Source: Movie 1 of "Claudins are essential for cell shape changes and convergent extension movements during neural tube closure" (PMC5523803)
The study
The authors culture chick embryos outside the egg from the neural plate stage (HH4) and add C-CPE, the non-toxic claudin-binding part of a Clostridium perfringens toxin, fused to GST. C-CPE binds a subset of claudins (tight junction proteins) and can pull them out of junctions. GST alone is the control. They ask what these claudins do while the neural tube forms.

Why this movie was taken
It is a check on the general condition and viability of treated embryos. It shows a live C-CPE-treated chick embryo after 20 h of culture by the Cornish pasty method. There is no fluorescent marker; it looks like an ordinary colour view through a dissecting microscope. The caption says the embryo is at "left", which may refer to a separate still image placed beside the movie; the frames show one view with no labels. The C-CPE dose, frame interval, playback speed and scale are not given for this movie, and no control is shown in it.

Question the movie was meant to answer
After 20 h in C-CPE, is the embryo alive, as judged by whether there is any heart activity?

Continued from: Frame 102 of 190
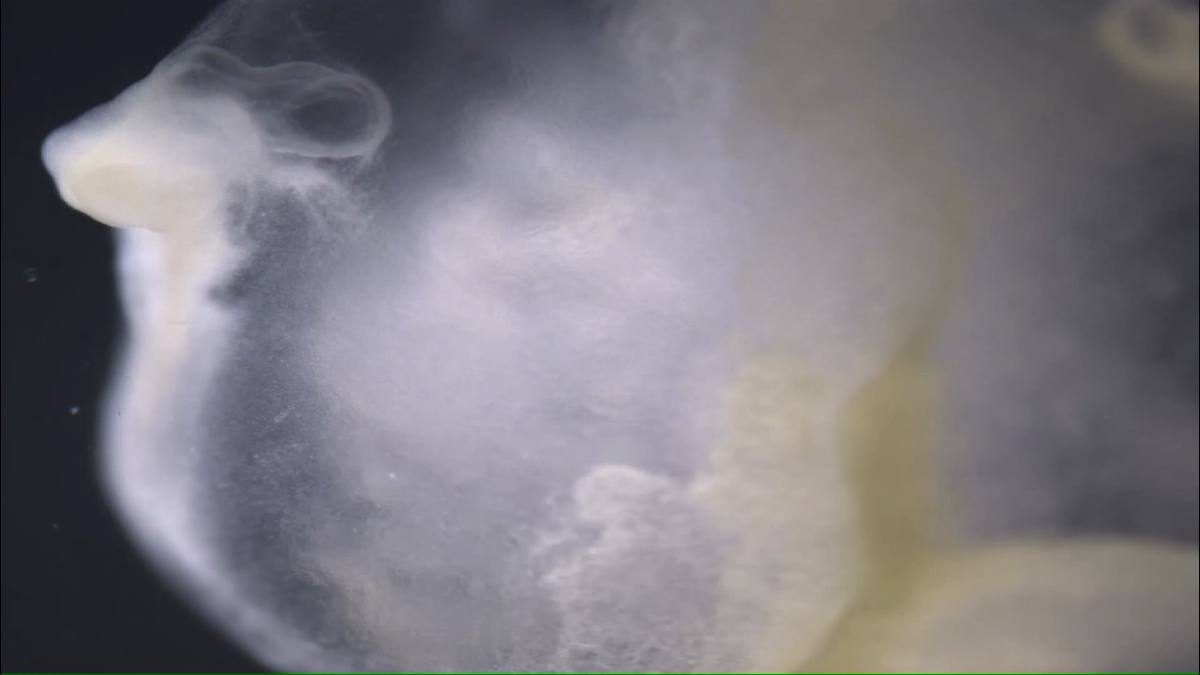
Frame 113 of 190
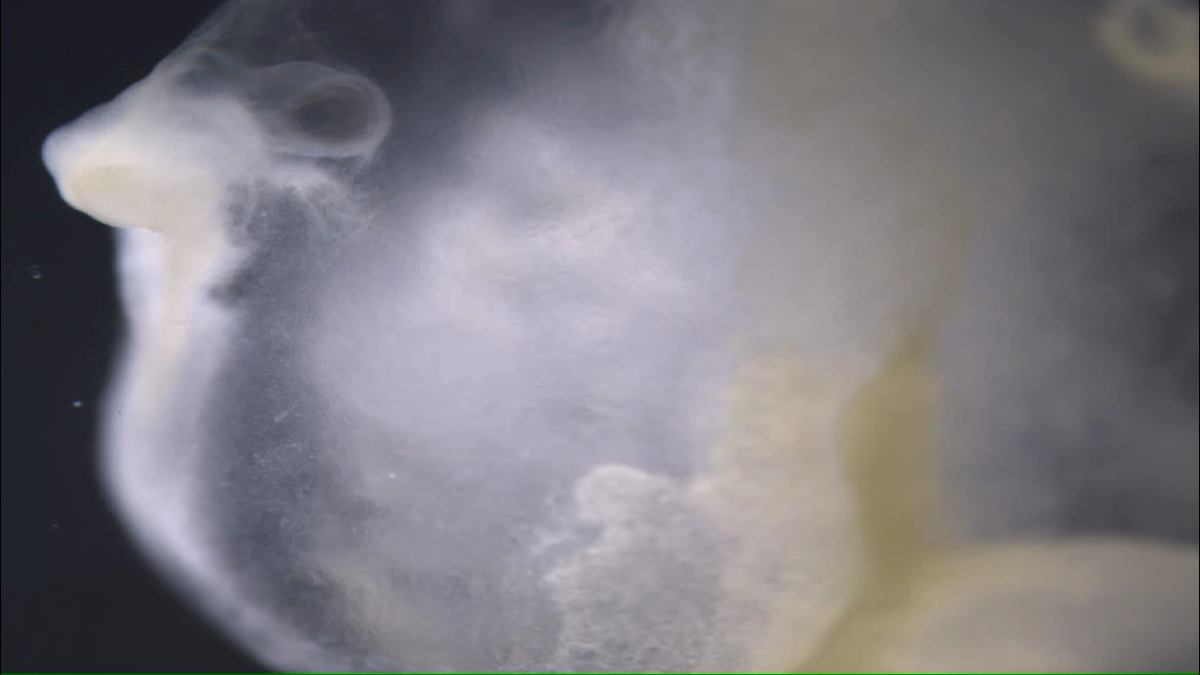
The heart contracts again at frame 113. The loop is wide and crisp through frame 112; at frame 113 its outer walls move inward, the wall toward the head shifts into the loop and fades, and the edges soften. The stretch of wall next to the head also moves inward this time, and the head tip shifts slightly toward the loop, while the trunk stays put. Specks in the medium make one even step in their usual direction, which again argues against fluid flow as the driver.

This narrowing is weaker than the one at frame 93. With beats sampled sparsely, a weaker narrowing may mean only that the wall was caught earlier or later in its contraction, so it is not evidence of a failing heart.

The cavity looks darker and tinted because the wall moved while the image was being taken, so wall position is the safer guide to contraction. The cells remain excitable and repeat the cycle, which supports survival, but forward flow is still not visible.

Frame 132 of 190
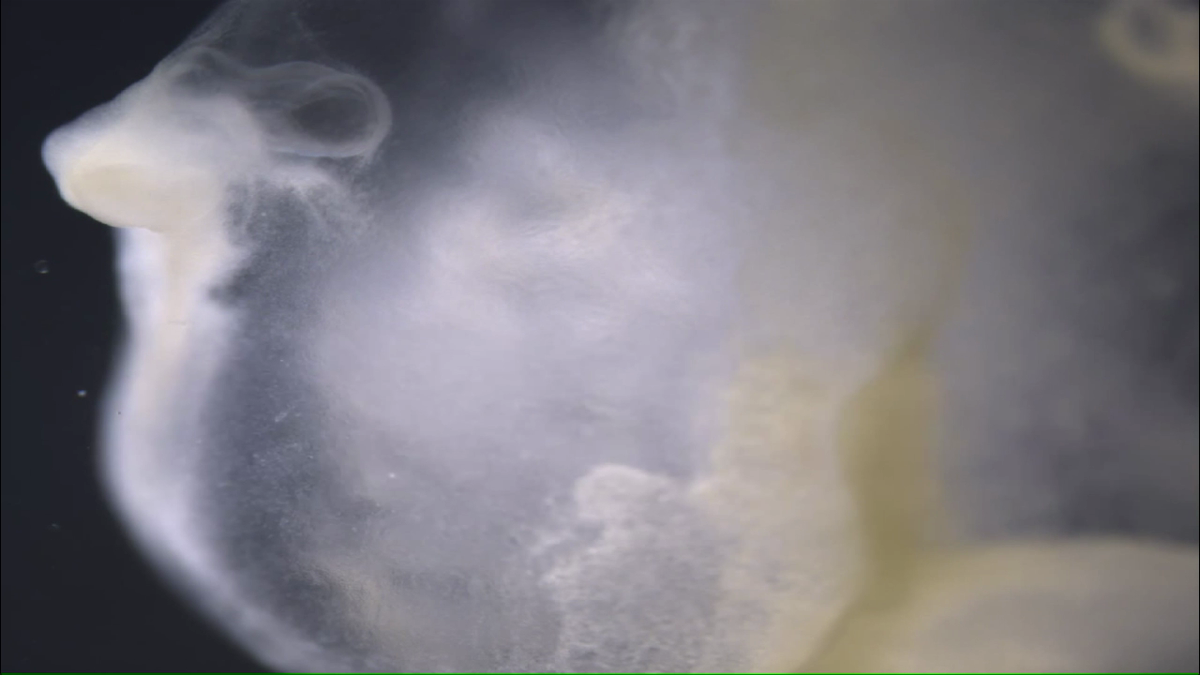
The heart relaxes and then starts to narrow again in this interval. The loop is narrow through frame 122, wide and crisp from frame 123 to 131, and at frame 132 slightly narrower, with its outer end only part of the way in. The stretch of wall next to the head, by contrast, has moved inward at frame 132 as far as in any view. The head and trunk barely move, and the specks in the medium drift on in one direction.

This is the second clear case, after frame 63, in which the part of the tube next to the head is drawn in while the outer end is still wide or nearly so. It strengthens the idea of contraction passing along the tube as a wave of excitation, with one segment shortening while another is relaxed.

The myocardium has again recovered and been excited anew, which supports survival. The spacing of the views is too coarse to call the rhythm regular or irregular, and no flow is visible.

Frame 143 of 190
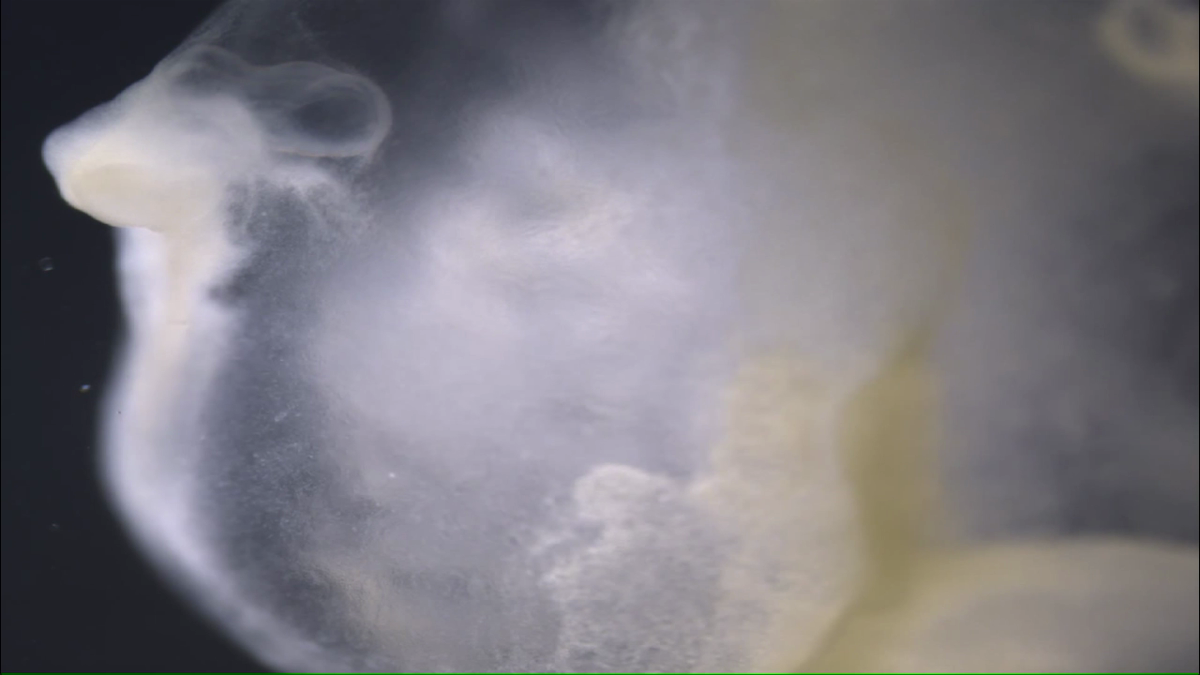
The heart is strongly contracted at frame 143. The loop is only partly narrowed through frame 142; at frame 143 its outer walls have moved much further in, the wall toward the head has shifted into the loop as strongly as at frame 93, and the edges are soft. The stretch of wall next to the head has meanwhile moved back out. The head tip shifts a little toward the loop, and the trunk stays still.

This repeats the swap seen between frames 63 and 72, with the part next to the head and the outer end taking turns. Such alternation within one continuous tube is expected when coupled cardiomyocytes are excited in sequence, and it is hard to explain by a stage movement, a tilt or drift of the medium.

Two narrow views in a row need not be one prolonged contraction, because a whole relaxation could fall between snapshots. Survival is well supported, but movement of the wall does not show that the tube is filling or pumping.

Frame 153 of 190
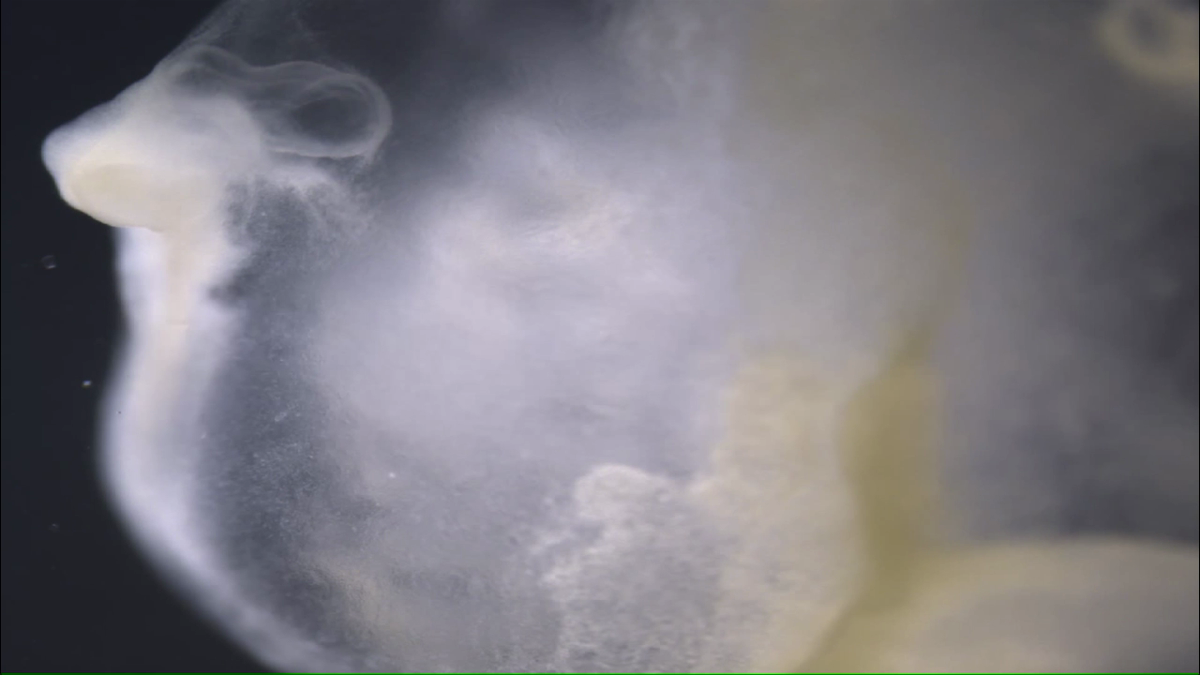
The heart relaxes at frame 153. The loop stays strongly narrowed through frame 152; at frame 153 its outer walls spring apart by about 2% of its width, the wall toward the head moves out and becomes distinct, and the outlines are crisp. The head tip eases back, and the trunk does not move.

The tube again returns to the size it had in all earlier wide views, even after one of the strongest narrowings. That constancy suggests full relaxation each time, with calcium cleared and the wall recoiling to a set shape, and it gives no sign of the stiffening or dilation expected of a failing heart.

The wide views resemble one another closely while the narrow ones vary, which fits a beat with a fairly quiet resting phase and a moving contracted phase sampled at different points. Survival is secure on this evidence, but fluid propulsion is still not visible.

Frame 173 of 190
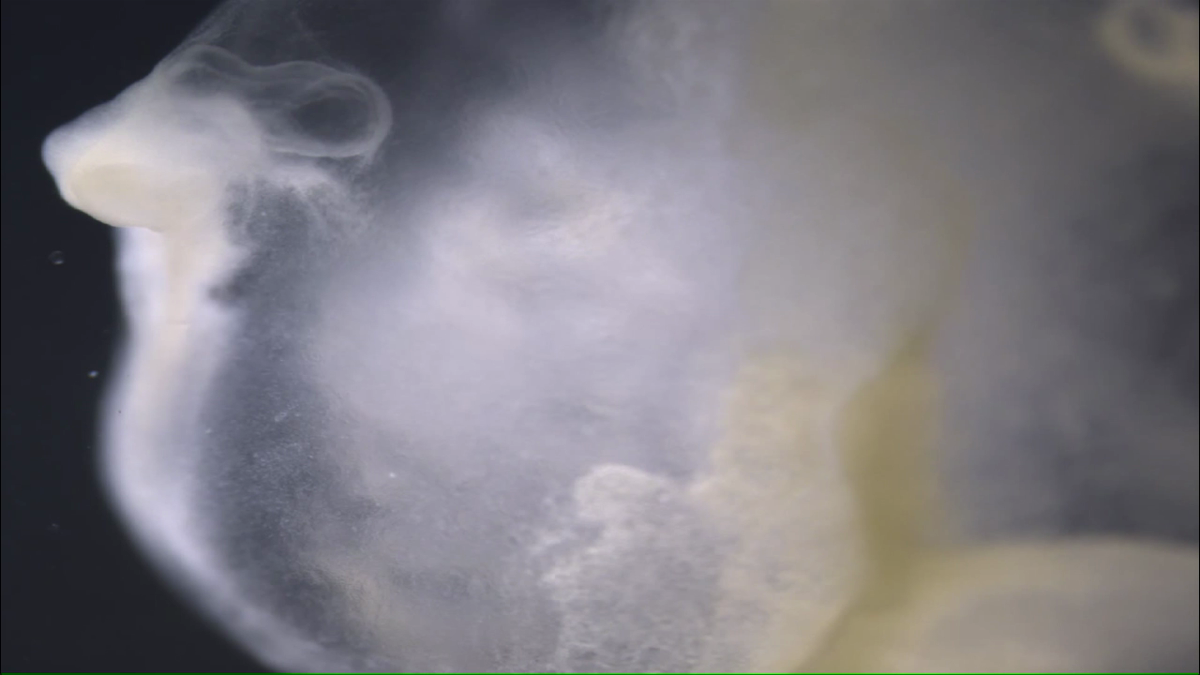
The heart goes through another contraction and relaxation. The loop is wide through frame 161, narrow and soft-edged from frame 162 to 172, and wide and crisp again at frame 173, with the wall toward the head moving in and then out. The head tip follows slightly, toward the loop and back, while the trunk stays in place.

The heart pulls on the head with each narrowing, so the movement originates in the loop and is passed to tissue attached to it. The specks in the medium keep drifting one way, unlike the to-and-fro wall, so external flow remains a poor explanation.

The contraction at frame 162 is of middling size, between the weak and strong ones seen before, and the tube recovers completely afterwards. I see no sign of the heart failing over this recording: calcium release, shortening and recoil still follow one another. How long each phase lasts cannot be measured from views about ten frames apart, and propulsion through the tube is still not visible.

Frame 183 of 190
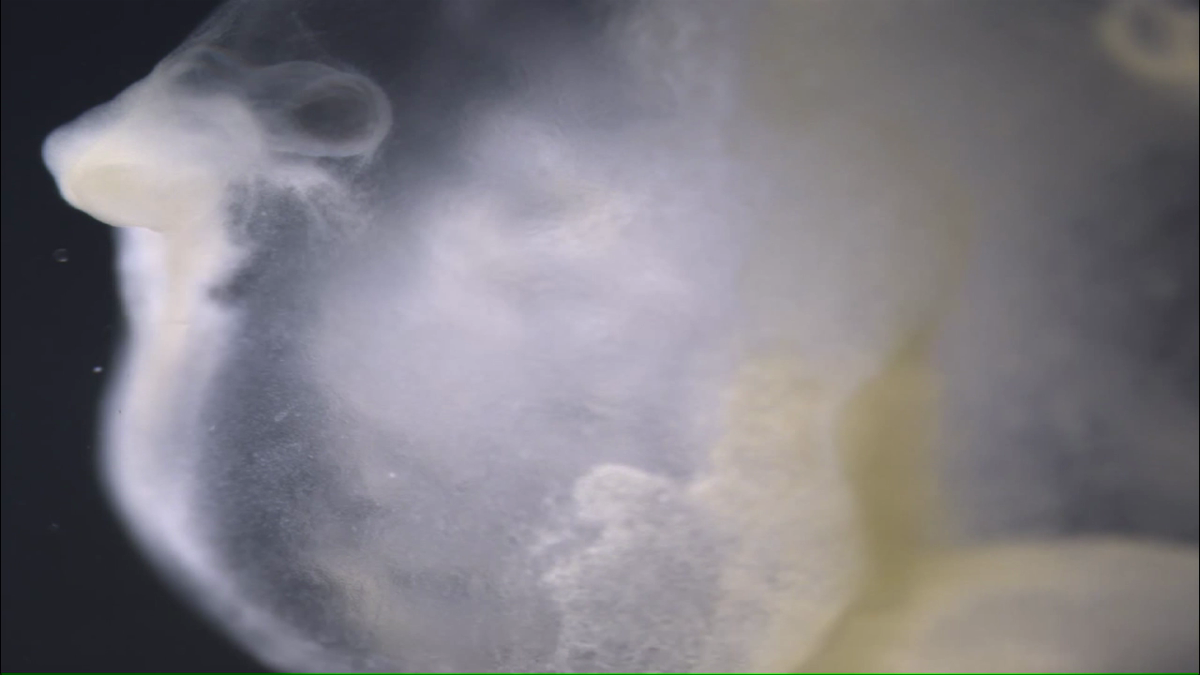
The heart has contracted again by frame 183, so the treated myocardium is still being excited near the end of the recording. The loop is wide and crisp through frame 182. At frame 183 its outer walls have moved inward, its lower wall has become a thicker, softer band, and the wall toward the head has shifted into the loop and faded, while the trunk stays put.

This is the ninth time the sampled views pass from wide to narrow, and the change has the same direction and local pattern as before. It comes about 20 frames after the previous narrowing, like most of the others, which fits a pacemaker that resets and fires again. The stretch of wall next to the head is drawn in too, as at frame 113, so the beat was again probably caught at a moment when more than one segment was shortened.

Repeated wall movement supports survival, without showing effective pumping.

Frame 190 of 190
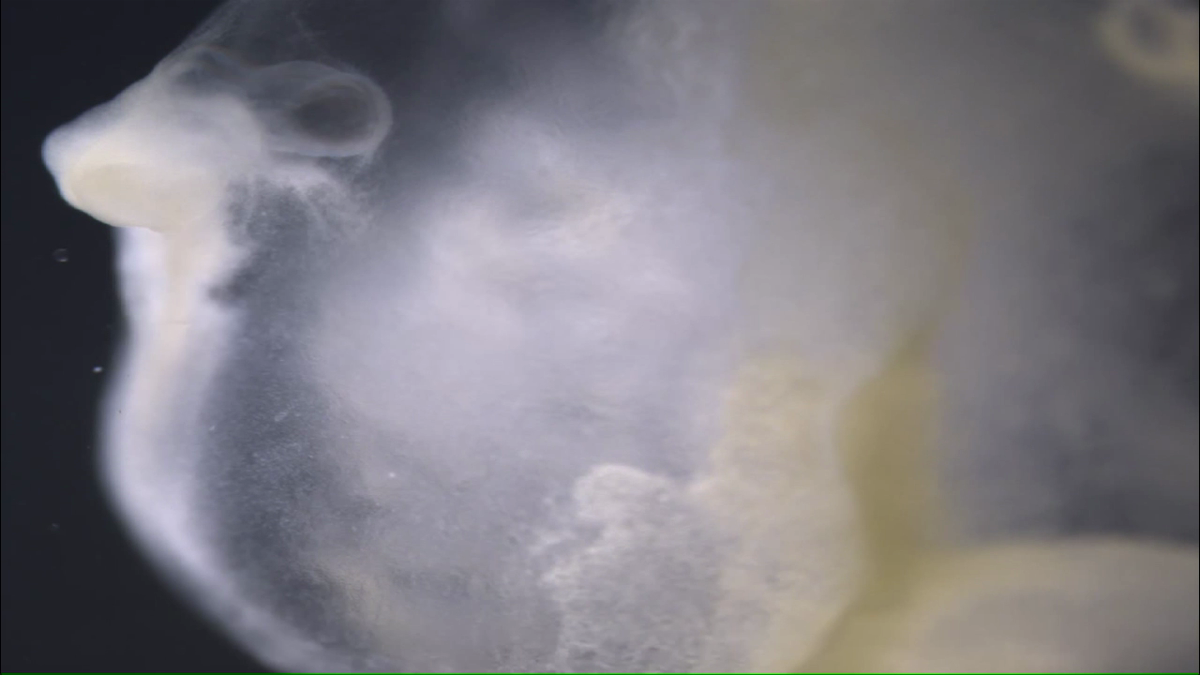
The heart region does not move on over these last frames because no new view of it arrives. The loop keeps the narrowed shape and soft, thick lower wall it had at frame 183, and even the drifting specks stand still. The stillness is therefore not a pause, and the recording ends before this contraction can be seen to relax.

The movie's question is answered by the earlier cycles. Nine narrowings, the first eight followed by return to the same wide shape, indicate that the myocardium of this C-CPE-treated embryo is excitable, mechanically coupled and probably driven by a pacemaker after 20 h, so the embryo is alive. The part of the tube next to the head and its outer end moved out of step, as in a contraction travelling along the heart.

C-CPE treatment has not abolished the heartbeat here, although the movie does not show how far claudins were lost. Without a control, time scale or visible blood flow, normal rate and effective pumping remain untested, as does neural tube closure.

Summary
The chick heart tube beats when pacemaker impulses spread through coupled cardiomyocytes: calcium rises, the wall shortens, then calcium is cleared and the wall recoils. Here the thin-walled loop beside the head, most likely the bent heart tube, alternates between a wide, crisp shape, probably relaxed, and a narrower, softer one, probably caught contracting. It is wide at frame 1 and turns narrow at frames 3, 23, 42, 72, 93, 113, 132 to 143, 162 and 183. It returns to the wide shape after each except the last, which is still held when the recording ends. Its facing walls move in opposite directions by about 1 to 2% of its width.

The embryo is seen afresh only about every tenth frame, so beats are undersampled. The alternation repeats every 23 frames or so, but a true period near 18 frames would look the same, and the real rate is unknown. The head tip is tugged slightly toward the loop; the trunk and membranes show no rhythmic movement. No growth, folding or tissue breakdown is visible.

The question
Yes, the embryo is alive after 20 h in C-CPE, because the heart region contracts and recovers repeatedly. The movie answers this clearly for the presence of heart activity. The best evidence is the return of the same wide shape after eight narrowings, with opposed wall movement that no stage shift would give. Steady one-way drift of specks in the medium does not explain it.

It answers general health only partly: with no control, time scale or visible blood flow, normal rate and pumping cannot be judged. One embryo cannot give a survival rate.

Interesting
1. The wall next to the head moves about a third of a cycle out of step with the outer end of the loop, clearly at frames 63 to 72 and 132 to 143, with intermediate timing between them. This is probably a contraction wave, as known along the chick ventricular tube from inflow toward outflow (PMC6463132). That the parts are out of step is fairly sure; direction is not, because of the undersampling. A small time offset between colour channels favours the shorter period, near 18 frames, and a wave running toward the head, which would be the outflow end. Faster imaging, or calcium or voltage imaging along the tube, would test it.

2. The loop is thin-walled and protrudes well clear of the head. It could be normal early bending, or a heart or pericardium swollen by altered epithelial fluid barriers. In other chick work, overexpressed Claudin-1 alters heart looping (study cited in PMC7372130), so looping may also deserve attention. Confidence is low without a control. Stage-matched GST embryos, myocardial staining, sections and tracer permeability would separate these.

3. The heart beats without visible blood flow or pulsation in the membranes. Probably beating simply precedes circulation, as is normal; delayed vessel formation or weak pumping are alternatives. Slow, sparse sampling could also hide flow, so its absence is only moderately sure. Injected fluorescent beads and endothelial and blood markers, compared with controls over later hours, would test this.

